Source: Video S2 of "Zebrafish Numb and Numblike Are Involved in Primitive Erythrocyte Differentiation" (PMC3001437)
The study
The authors inject zebrafish embryos at the 1- to 2-cell stage with a morpholino that blocks translation of both numb and numblike, two known inhibitors of Notch signalling, and examine what this does to embryonic blood formation. Embryos injected with a standard morpholino with no target in zebrafish serve as controls.

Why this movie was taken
It is part of the basic description of the injected embryos, from a set of three videos in which live controls and knockdown embryos are filmed to look at blood flow. This one shows a single living embryo given the numb/numblike morpholino (0.8 pmol) at 48 hours post fertilization. In normal zebrafish, primitive blood cells enter the circulation at 24-26 hours. It is a high-magnification bright-field view of the mid-trunk, in one panel, with no fluorescent marker shown. The exact fish strain, frame interval and scale are not given, and no clock or labels are printed. Some of the 30 frames are repeats (about 17 distinct).

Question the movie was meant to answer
What is the state of blood circulation in the trunk of an embryo lacking normal Numb and Numblike at this age?

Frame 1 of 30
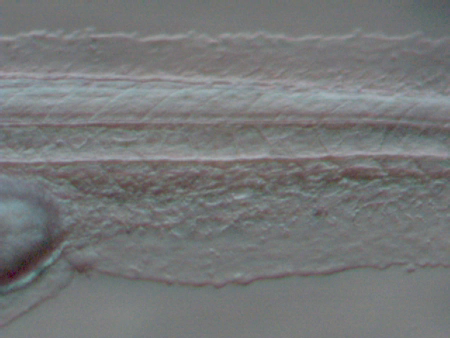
The trunk's circulation is a loop under the notochord: the heart drives blood tailward in the dorsal aorta, and it returns through the caudal and posterior cardinal veins just below. Its first red cells arise in the intermediate cell mass, in this same ventral region, and in normal embryos they enter the flow at 24-26 hours, so by 48 hours they should stream past here continuously. Numb and Numblike restrain Notch, which in other work guides arterial identity and blood stem cell formation. The knockdown asks whether trunk circulation still forms without that restraint; missing flow could reflect too few blood cells, faulty vessels or a weak heart.

The embryo has built its basic body axis. Large vacuolated cells fill the notochord, with the neural tube above it and oblique myosepta dividing the muscle into segments. The yolk extension ends at the left, near the probable cloacal opening, and thin fin folds border the trunk, their edges somewhat ragged. Beneath the notochord, where aorta and vein should run, the tissue is granular, and I cannot make out a clear lumen or a distinct file of blood cells. Without a marker, blood cells are hard to tell from the surrounding mesenchyme, and one still cannot show flow; cells moving along the vessels in later frames would.

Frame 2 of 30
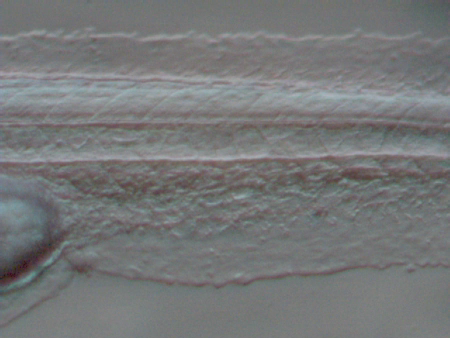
The trunk shows no moving blood over this interval. Beneath the notochord, where the aorta and vein should run, the same grains and ridges stay in place from the yolk extension tailward, and no cell can be followed shifting along the axis. Circulating red cells would rearrange the pattern inside a vessel between frames, as they do from one frame to the next in the aorta of the control embryo filmed in the same way, so this stillness fits tissue whose cells are fixed in place rather than carried by blood.

The interval is unknown, but these are two separate exposures, not a repeat. Bright-field detects flow only through the cells it carries: a beating heart could be pushing clear plasma through open vessels and leave no trace here. Stillness therefore cannot yet separate a shortage of red cells from stalled flow or closed vessels. The muscle segments and notochord also hold still, so body movement is not masking a passing cell.

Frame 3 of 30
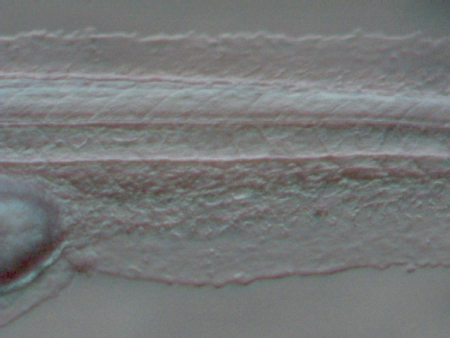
The trunk again shows no circulating blood. The grainy tissue between the notochord and the ventral fin fold keeps its pattern, including beside the end of the yolk extension, where blood returning from the tail should pass on its way to the heart. No cell can be followed along the aorta or vein, and the slight differences there are no larger than image noise.

The surrounding tissue also shows no rhythmic shift. In the control embryo, whose vessels are full of moving cells, the notochord, yolk extension and fin swing back and forth by far less than a cell's width, probably with the heartbeat; no comparable swing appears here. That hints that little pulsatile force reaches this level, but only hints: three frames are few, and another knockdown embryo filmed the same way lacks the swing although a few cells still travel through its trunk. Too few red cells, closed vessels and weak pumping all remain possible, and the heart is out of view.

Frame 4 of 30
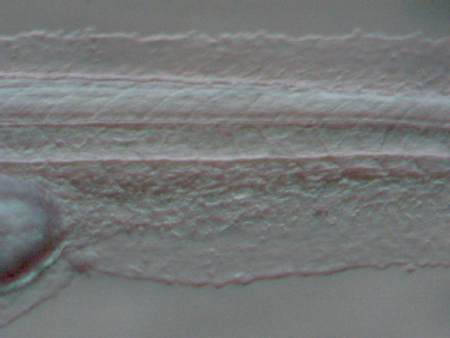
The trunk still carries no visible blood cells. The tissue between the notochord and the ventral fin fold keeps the same grains and ridges, both around the end of the yolk extension and further toward the tail. The slightly crisper texture extends into the fin and muscle as well, so it reflects image sharpness rather than cells moving in a vessel.

One structure bears on the cause. A darker, elongated patch just under the notochord, toward the tail, lies about where the dorsal aorta should run, and it stays in place with its outline unchanged. It could be part of a vessel wall or lumen, or red cells that formed but are stalled there. It could equally be ordinary mesenchyme, since bright-field cannot identify it. Stalled cells would point to a problem with flow or vessels, whereas an empty lumen would fit a shortage of red cells; this interval does not decide between them.

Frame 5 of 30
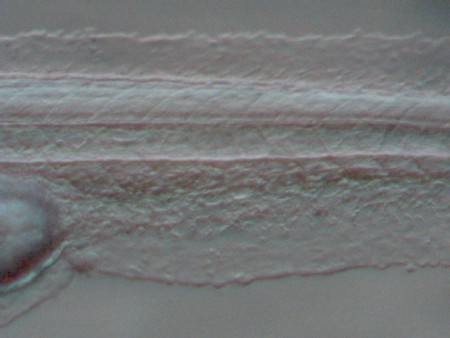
The trunk circulation still shows no moving blood cells. Between the notochord and the end of the yolk extension, where the aorta and returning vein should run close together, individual grains and ridges can be matched one for one with the previous frame. That matters because a steady stream of red cells could keep the same overall texture, but different cells would occupy each position from moment to moment. The darker patch further tailward under the notochord also keeps its place and outline, so if it does contain blood cells, they are not being carried along.

The tissue gives no new clue to the cause. I see no displacement of the vessel region that would suggest a pulse, and this is a fresh exposure rather than a repeat, so the stillness is real at this resolution. Too few red cells, obstructed or unformed vessels and weak pumping therefore remain equally open.

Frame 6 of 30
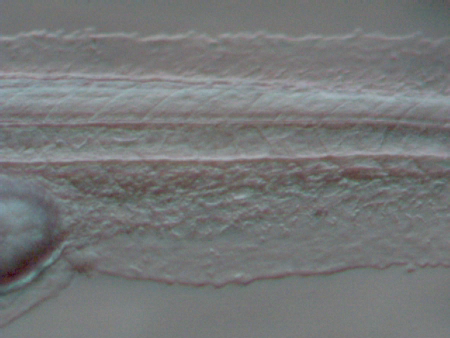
The trunk again shows no circulating blood cells. The tissue wedged between the yolk extension's end and the notochord changed no more than image noise: its grains and ridges match those of the previous frame, and so does the small dark spot at the probable cloacal opening. No cell enters or leaves the region where the aorta and vein should run.

The stillness now holds over six distinct exposures, which makes a brief pause between heartbeats a less likely explanation, though unknown timing keeps that from being firm. In normal embryos of about this age, aortic blood cells reach peak speeds of one to a few millimetres per second (PMC1955438), so a normal stream would cross a field like this in about a second or less. The muscle segments and notochord keep their form, so the tissue is not visibly breaking down over this interval. That fits a circulatory defect but does not show whether blood cells, vessels or heart are at fault.

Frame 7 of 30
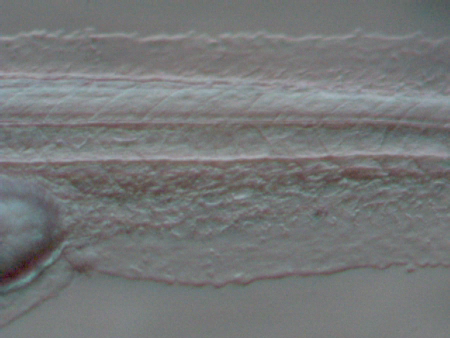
The trunk still carries no visible blood cells, and the vessel region did not visibly change. Beneath the notochord, just tailward of the yolk extension, the grains keep the same neighbours.

This static, darker patch of rounded grains lies about where, in normal embryos, the posterior blood-forming tissue surrounds the caudal vein. The grains could be blood precursors that never entered the flow, or simply stromal and mesenchymal cells; bright-field cannot tell which. Similar granular tissue holds still in another knockdown embryo filmed the same way while single blood cells travel past it, so much of such grain is probably fixed tissue rather than stalled blood. If some of the grains here are blood cells, the knockdown embryo made them but is not circulating them, whereas if they are stroma, a shortage of red cells remains just as likely. The absence of movement within the patch shows only that no visible stream passes through it.

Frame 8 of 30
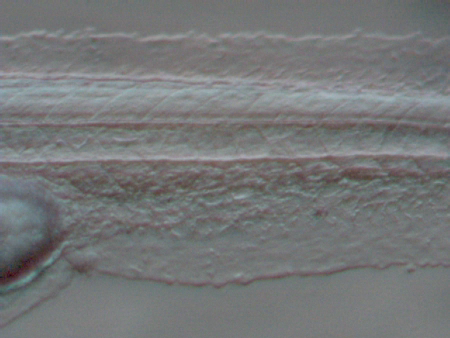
The trunk did not visibly change, and no blood cells pass through it. Between the end of the yolk extension and the notochord, the grains and ridges keep their positions relative to one another. The borders of the vacuolated notochord cells hold just as still, so the vessel region is no more mobile than a tissue that carries no blood.

The intact notochord and muscle segments do not argue against a circulatory failure. Zebrafish embryos this small get enough oxygen by diffusion through the skin, and in other work mutants with a silent heart or almost no red cells survive for days with a well-formed trunk. This embryo could therefore lack flow and still keep its tissues in order. For the same reason, their good condition does not help choose between too few red cells, defective vessels and a weak heart.

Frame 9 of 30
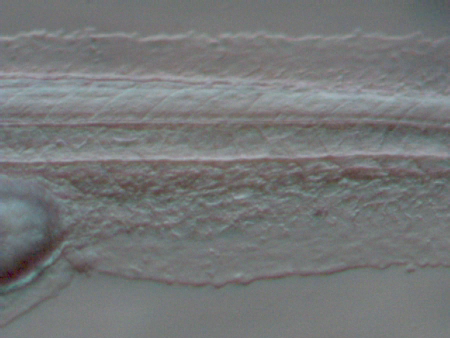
The trunk still carries no visible blood cells, and its tissue did not measurably change. Beside the end of the yolk extension, the darker grains under the notochord keep the same neighbours, so nothing was carried along a vessel.

The stillness also extends to the smaller branches. In the control embryo of the same age, filmed in the same way, moving cells trace the intersegmental vessels, which sprout from the aorta and climb between the muscle segments, and the vessel joining them along the back. Here no cell moves along the segment boundaries or above them, so there is no sign of blood taking a side route around a local block in the aorta or vein. Because this view reveals those branches when they carry cells, their silence fits a trunk-wide lack of circulating cells, although a focal plane away from the branches could still hide a rare one. It leaves the cause open, since too few red cells, unformed vessels or a weak heart would each empty the branches.

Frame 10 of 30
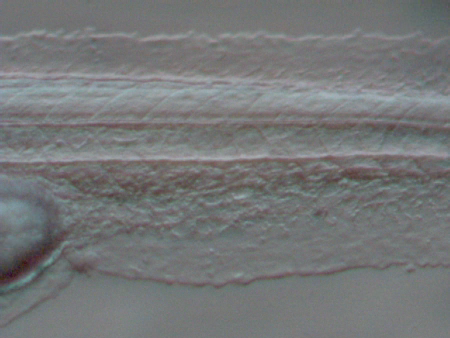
The trunk did not visibly change, and again no blood cell passes through it. The grains between the notochord and the yolk extension's end, and those along the path of the returning vein toward the cloacal region, match the previous frame, with differences no larger than image noise.

A third of the way through the movie, this begins to bear on how severe the defect is. In another embryo given the same knockdown and filmed the same way, isolated cells can be followed one by one along the vein toward the heart, the slowest staying in view for many frames. No such traveller appears here in ten distinct exposures, so this embryo more likely has almost no cells in circulation or almost no flow to carry them; a merely anaemic embryo with working flow would probably show one. Those isolated cells also advance without obvious rocking, so the lack of rocking here says little about the heart. A single fast cell could still slip between exposures.

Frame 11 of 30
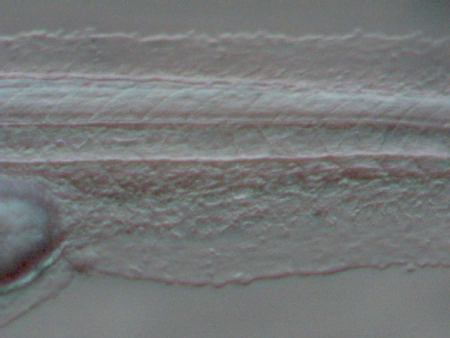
The trunk did not visibly change, and no blood cell passes through it. Around the end of the yolk extension, the grains beneath the notochord and the ridges running toward the cloacal region keep the same neighbours.

The heart cannot be judged from this stillness. Cells rocking with a weak beat would be visible only if free cells were inside an open vessel, so their absence cannot exclude a weak heart in an embryo that also has few red cells. The persistent stillness therefore supports absent visible circulation at this level, but not one particular cause. Excess Notch signalling could plausibly act on the blood precursors themselves or on the vessels that should carry them, and in mice Numb and Numblike are also needed to build heart-muscle sarcomeres (PMC8803338). A bright-field view of the trunk cannot separate those effects.

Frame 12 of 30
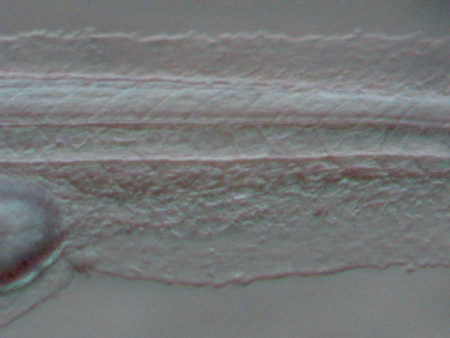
The trunk did not visibly change, and no blood cell passes through it. Toward the tail, the elongated dark patch under the notochord keeps its outline and the same neighbouring ridges.

The patch's darkness is weak evidence for stalled red cells. Haemoglobin would absorb light, but the same dark tone lines the lower edges of the notochord and yolk extension, where it more likely comes from the contrast optics at a steep boundary. The patch may therefore be a vessel wall or a fold in the mesenchyme. If it does hold blood cells, they are probably packed or attached, because loose cells in an open lumen would tend to shift with even a faint pulse. A pool of stalled blood is thus possible but unproven, and a shortage of red cells remains at least as plausible.

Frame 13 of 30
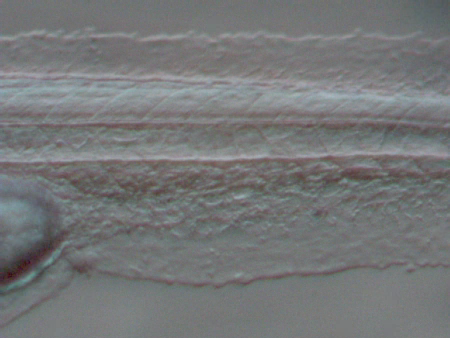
The trunk did not visibly change, and no blood cell passes through it. In the wedge between the notochord and the end of the yolk extension, the dark grains and the ridges slanting toward the cloacal region keep their neighbours, and the faint differences are no larger than image noise.

The muscle is equally quiet, with no twitch shifting the segment boundaries. Embryos of this age can twitch or swim, so this one was probably anaesthetized or simply resting during a short recording. Anaesthesia matters because high tricaine weakens the heart: in one study of a 48-hour embryo, a cardiac-suppressing dose cut peak aortic blood speed by about 40% (PMC1955438), which slowed flow without stopping it. The control embryo filmed with the same kind of setup streams blood through its aorta, vein and branches, so routine handling is an unlikely cause here, unless this embryo is unusually sensitive or received a different dose.

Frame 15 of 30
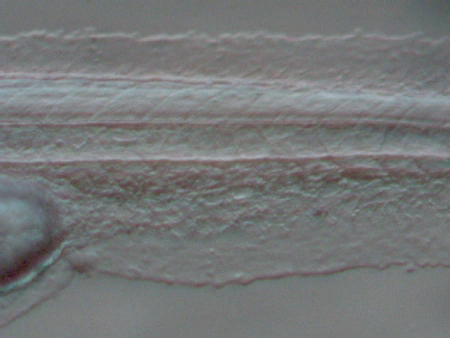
The trunk did not visibly change, and no blood cell passes through it. Beside the end of the yolk extension, the grains under the notochord and the ridges leading to the cloacal region can be matched one for one through the interval. The video carries static tissue over almost unchanged here, but moving cells still show through similar stretches in another knockdown embryo's movie, so the quiet is informative.

Pigment cells are not hiding the flow: I see no obvious dark melanophores along the back, only a small dark spot near the lower border of the tail tissue that could be one. The control embryo of the same age has a row of dark patches above the neural tube, probably lightly pigmented melanophores, so a pigment-blocking treatment or pale strain shared by both would not explain the whole difference. General delay or an effect of the knockdown on neural crest is possible, from one embryo each. Delay matters because a late embryo might not yet circulate blood. It would have to lag by roughly a day, however, since circulation normally starts at 24-26 hours, and the well-formed notochord and muscle segments cannot by themselves rule that out.

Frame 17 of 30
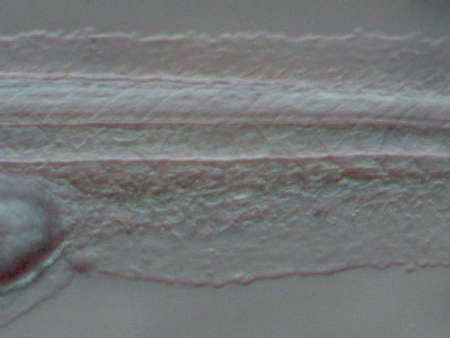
The trunk did not visibly change, and no blood cell passes through it. Just tailward of the yolk extension, the grains under the notochord and the ridges slanting toward the cloacal region keep the same neighbours throughout.

This stillness excludes visible transport through the vessels, but says little about slower blood-cell behaviour. In normal embryos, primitive macrophages crawl through tissue at only microns per minute, and blood precursors divide over hours, so neither would show in what is probably a recording of seconds. Blood cells could therefore be alive, crawling or maturing in this region without circulating. Deciding whether the knockdown embryo makes red cells at all would need a marker such as gata1 or a haemoglobin stain; a vessel marker would test whether the aorta and vein formed.

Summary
In a 48-hour zebrafish embryo, the heart drives red cells tailward through the aorta beneath the notochord, and veins below return them. These cells normally enter circulation at 24-26 hours. In this numb/numblike knockdown embryo, no blood cell moves through the trunk in any of the 30 frames. Grains and ridges under the notochord, from the end of the yolk extension tailward, kept the same neighbours, and the darker patch further tailward held its outline. I saw no pulse, rocking cells or flow along segment boundaries, and no muscle twitch. The control embryo, filmed in the same way, streams cells through aorta, vein, intersegmental branches and the vessel along the back. A second knockdown embryo shows only a few cells, travelling singly along the vein toward the heart. The embryo filmed here is therefore the more severe of the two. Its notochord and muscle segments stayed intact, which is compatible with absent circulation because embryos this small obtain oxygen by diffusion (PMC7969590). The frame interval is unknown, so elapsed time cannot be given; the recording is a brief sample at 48 hours, not a developmental sequence.

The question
The embryo has no visible blood-cell circulation in this part of the trunk. Frames 1 to 12 show it best, because they are separate exposures and the vessel region remains matched grain for grain, whereas the control's aorta is rearranged in every frame. From about frame 13 the video carries static tissue over nearly unchanged, yet moving cells survive similar stretches in the second knockdown movie, so the later frames still argue against passing cells. The movie answers the question partly. A rare fast cell could fall between exposures, and clear plasma could flow unseen. It cannot distinguish too few red cells from defective vessels, weak pumping or delay; the control makes routine handling or anaesthesia unlikely. Two knockdown embryos and one control agree that circulation is impaired, but they do not show the morpholino's specificity or that Notch was involved.

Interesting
1. The fin-fold margins are ragged, especially dorsally, throughout this movie and in the second knockdown embryo, while the control's dorsal margin is smooth. Numb affects cell adhesion and polarity in other epithelia, so the epidermis may be weakened; morpholino toxicity or handling could do the same. The difference is clear in these three embryos, its cause uncertain. Count dying cells, stain epidermal junctions and attempt rescue with morpholino-resistant numb mRNA.

2. The control's notochord, yolk extension and fin swing back and forth by far less than a cell's width, probably with the heartbeat. This embryo shows no such swing, and neither does the second knockdown embryo, whose few cells still move. Pumping may therefore be weak as well as blood cells scarce; in mice Numb and Numblike support sarcomere assembly in the heart (PMC8803338). Confidence is low, because the swing is sampled only about twice per cycle and may differ with mounting. Film the heart directly at high speed and measure rate and stroke.

3. The back lacks the row of dark patches, probably melanophores, seen in the control. Delay or impaired neural crest could explain this; a treatment shared by both would not explain the whole difference. Check staging and treatment, then compare crest and melanophore markers (sox10, mitfa, dct).

4. A stationary dark patch lies under the notochord, and I see no clear vessel lumen. It could be stalled blood, a vessel wall or mesenchyme; confidence in any identity is low. A haemoglobin stain with a gata1 reporter would test for red cells; a kdrl reporter and dye injection would test whether vessels formed and are open.

